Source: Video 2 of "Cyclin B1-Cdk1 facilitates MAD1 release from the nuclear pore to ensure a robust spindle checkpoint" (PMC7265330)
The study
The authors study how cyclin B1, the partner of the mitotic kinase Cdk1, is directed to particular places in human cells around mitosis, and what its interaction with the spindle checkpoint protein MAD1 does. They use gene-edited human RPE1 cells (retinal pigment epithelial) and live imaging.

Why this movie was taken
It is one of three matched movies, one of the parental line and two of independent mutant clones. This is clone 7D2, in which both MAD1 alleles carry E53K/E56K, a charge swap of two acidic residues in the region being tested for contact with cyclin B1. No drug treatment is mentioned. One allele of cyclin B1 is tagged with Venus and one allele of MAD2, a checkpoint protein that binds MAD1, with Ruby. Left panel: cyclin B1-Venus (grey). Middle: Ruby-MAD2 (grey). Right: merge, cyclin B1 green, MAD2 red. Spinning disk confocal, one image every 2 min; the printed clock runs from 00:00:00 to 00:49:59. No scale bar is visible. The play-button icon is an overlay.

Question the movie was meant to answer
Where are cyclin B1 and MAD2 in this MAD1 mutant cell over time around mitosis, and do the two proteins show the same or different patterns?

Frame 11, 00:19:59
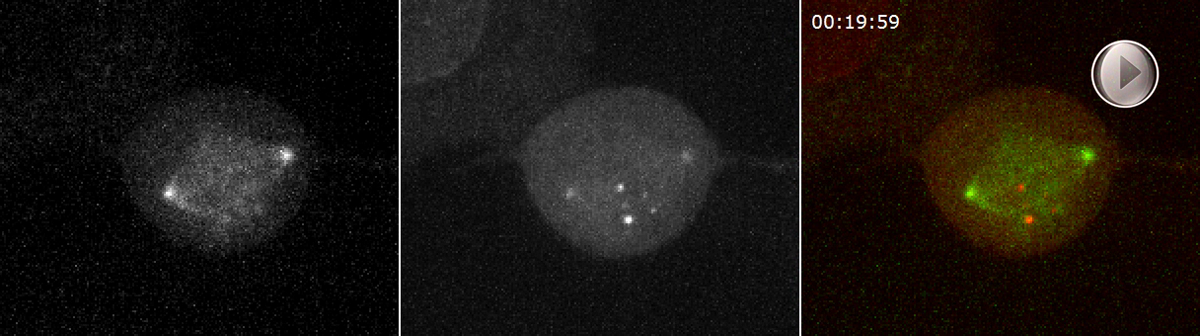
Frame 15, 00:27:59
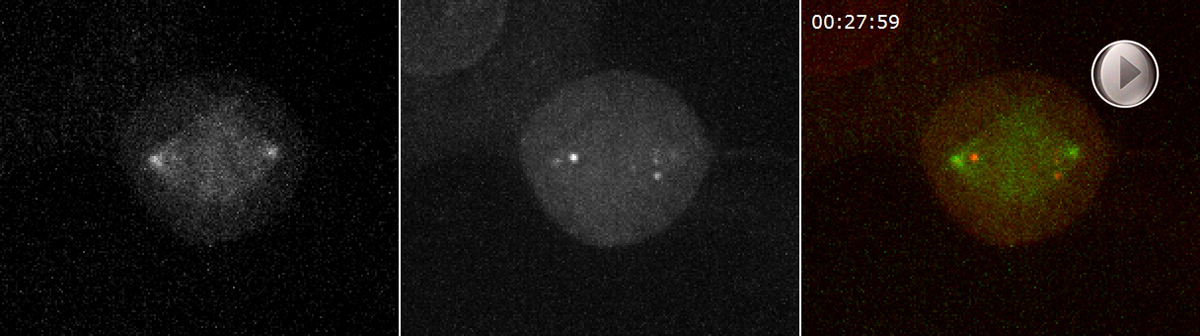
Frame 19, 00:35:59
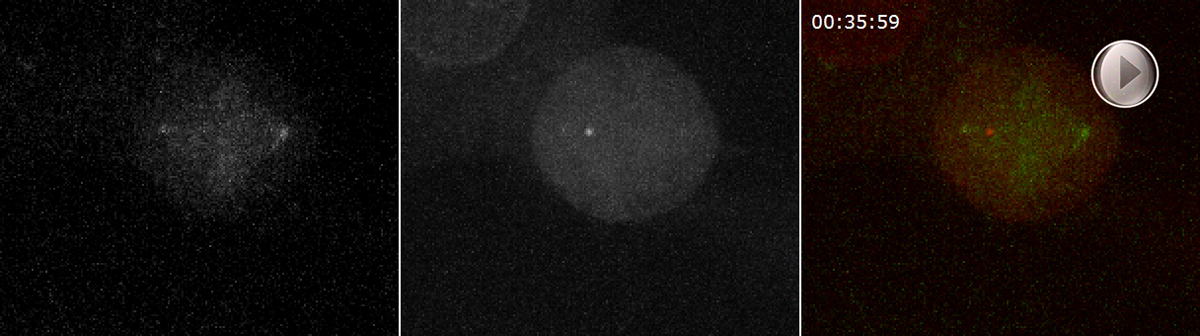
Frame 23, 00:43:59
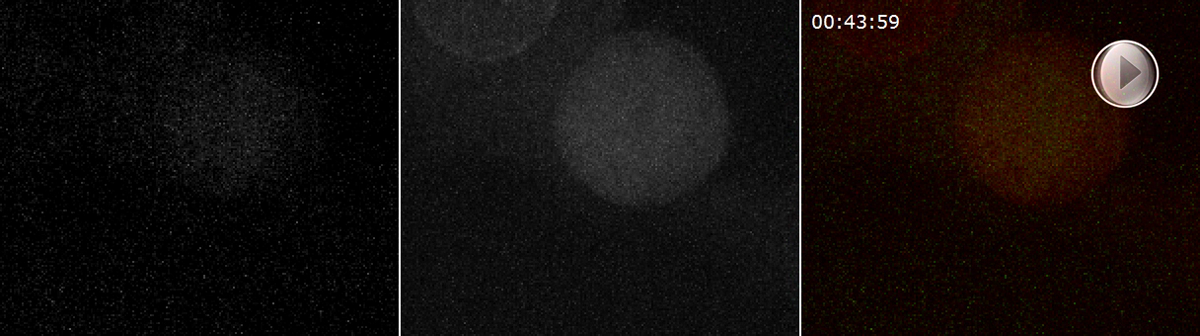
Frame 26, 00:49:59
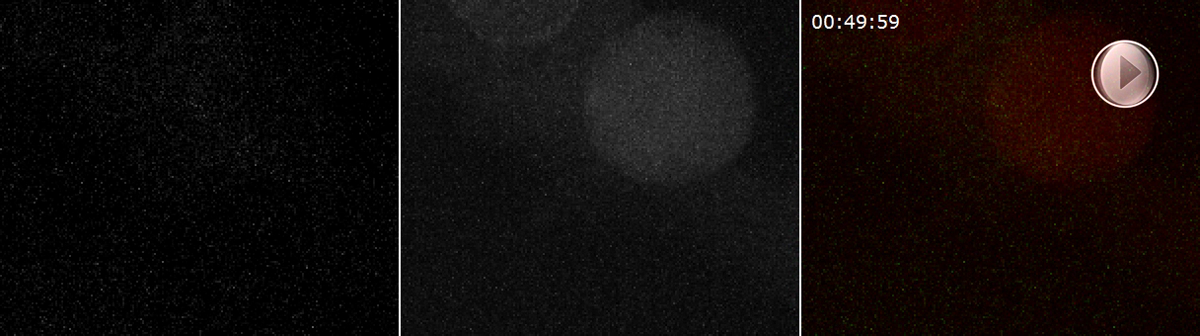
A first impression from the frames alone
Cyclin B1 declines steadily while a bright MAD2-positive kinetochore is still present. Seen: cyclin B1-Venus fades progressively from 00:27:59 to 00:37:59, while one kinetochore stays strongly MAD2-positive and diffuse Ruby-MAD2 falls much less. Earlier measurements in the notes put the loss at about 10% per frame, about twice the previous rate, with another acceleration as the last punctum clears. Established: unattached kinetochores restrain APC/C-driven cyclin B1 destruction. Inference: one kinetochore may restrain the APC/C only partly, and the mutation may lower its output. Bleaching or cell movement out of focus remain partial alternatives.

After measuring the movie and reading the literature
Cyclin B1 falls while one kinetochore still signals
In one dividing human cell with mutant MAD1, the mitotic protein cyclin B1 began to disappear about ten minutes or more before the last bright checkpoint-marked spot, probably an unattached kinetochore, moved to the cell centre and lost its mark; why is untested.

The tests that would settle the cause are missing: no proteasome-inhibited control, no undrugged parental cell filmed to its last MAD2-positive kinetochore, no kinetochore marker. The single-punctum case was seen in 1 of 5 movies and in 1 of 2 undrugged mutant cells.

An unattached kinetochore is expected to keep the spindle checkpoint on and cyclin B1 stable. In this MAD1 E53K/E56K cell, cyclin B1-Venus falls while one bright MAD2-positive punctum still sits near a pole.

The observation holds. Central Venus is nearly flat at frames 10-13 (0.027 per 2-min frame), then falls at 0.103 from 15 to 20, about 40% in ten minutes. Diffuse MAD2 falls only 0.034-0.040. Treating the whole earlier slope as bleaching leaves a drop from 92% to 63%. Some measurements are less clean: frames 10-13 are the flattest baseline, and against frames 4-10 the rise is only about two-fold; at the cell periphery the rate hardly changes (0.078 to 0.088). Bleaching and focus drift contribute but are unlikely to be the main cause. Other puncta remain at frames 15-16; from 17 the bright one is essentially alone. It then moves from the pole to the centre by frame 22, fading as it arrives.

The first reading's acceleration as the punctum clears is mostly fractional: absolute loss rises 1.7-fold, from 5.8 to 9.8% of plateau per frame. That fits partial restraint of the APC/C, but also a gradual ramp in which the last kinetochore matters little. The other undrugged mutant, V3, shows a ramp with its faint puncta already gone, which counts against a general rule.

The role of the mutation is untested. The undrugged parental movie never gets below seven puncta. With reversine, the mutant (V7) loses cyclin B1 with many puncta left, but the parental cell (V6) also speeds up with two or three. Untreated mitotic timing looks similar in all lines (Fig. 3B).

The paper reports the population version with reversine (Fig. 4D). A parallel study finds that a related MAD1 mutant arrests poorly with few unattached kinetochores (PMC7298293), and a review describes graded checkpoint strength (PMC5192424). What is left as new is one undrugged cell in which the order of events can be seen.

By-product, by eye: the clone labels of Videos 2 and 3 appear swapped relative to Figures 2C and 5A. Verdict: real in one cell, of a known kind, cause open.

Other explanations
Delay without partial restraint: MCC made earlier decays and cyclin loss ramps up gradually; the last kinetochore makes no measurable difference. About 30%. V3 shows such a ramp with no punctum (f14-20: 2.4, 3.1, 7.3, 10.9, 16.3, 17.5% per frame, although faint puncta remain at f14-15), and the 1.7-fold step at f20 is modest. Against: the f15-20 rate is flat rather than rising. Not excluded.

Photobleaching as main cause: about 4%. f10-13 at the same settings gives 0.027 per frame, but cell rounding could hide some bleaching, so this is not a strict upper limit.

Focus or z drift as main cause: about 6%. Poles dim in turn (left f18, right f21) and ring MAD2 loss doubles, so some drift exists; it does not match a Venus loss nearly three times the MAD2 loss.

MAD2 in transit or at a non-kinetochore site: about 5%. It moves away from the pole, not towards it.

Mutation irrelevant (normal RPE1 behaviour; compatible with the first two readings): at least as likely as a mutation effect. V6, parental with reversine, speeds up to 4.4-5.9% per frame at f17-20 with 2, 2, 3, 0 spots detected, but the drug itself weakens the checkpoint.

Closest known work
Nearest opened: PMC7265330 (source): same cells, early cyclin B1 loss in mutants; differs in reversine and population means. PMC7298293 (opened in passages): MAD1-3EK cells arrest less well with a CENP-E inhibitor, which leaves a few unattached kinetochores; arrest measured, not cyclin B1 against kinetochore number in one cell.

PMC5192424 (review, opened in passages): incomplete APC/C inhibition degrades cyclin B while unattached kinetochores remain; SAC strength is rheostat-like (citing Collin et al. 2013); a kinetochore can signal yet fail to inhibit anaphase (citing Dick and Gerlich 2013). The two primary papers did not come up in my searches and were not opened.

PMC5917450 (opened in passages): cyclin B loss in arrest is faster with a weakened SAC. PMC6446853 (opened in passages): MAD1 recruits CDK1-cyclin B1 and supports the SAC. PMC7098889 (abstract only): reduced kinetochore MAD2 and slippage.

Left as new: one undrugged mutant cell in which the order of events can be seen.

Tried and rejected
Automatic masks jumped in area at f20, so a tracked disc was used. The neighbour cell failed as a bleaching control: Venus near background, MAD2 nucleus drifting out of frame. My earlier wording that the effect is equal in every zone was too strong: the outer ring barely changes rate. The 3-fold acceleration as the punctum clears is mostly division by a shrinking signal. Late values (f24-26) are sensitive to the clipped background. Venus at the punctum exceeds the null 99th percentile in f15, f17 and f18 but not f14, f16 or f19-22: 3 of 9 frames, near the pole, not claimed as recruitment. MAD2 counts in V6 and V7 use a fixed threshold, are noisy, and V6/V7 Venus was not bleach-corrected. V6 and V7 also lose Venus quickly in their first frames, around mitotic entry; not used as evidence.

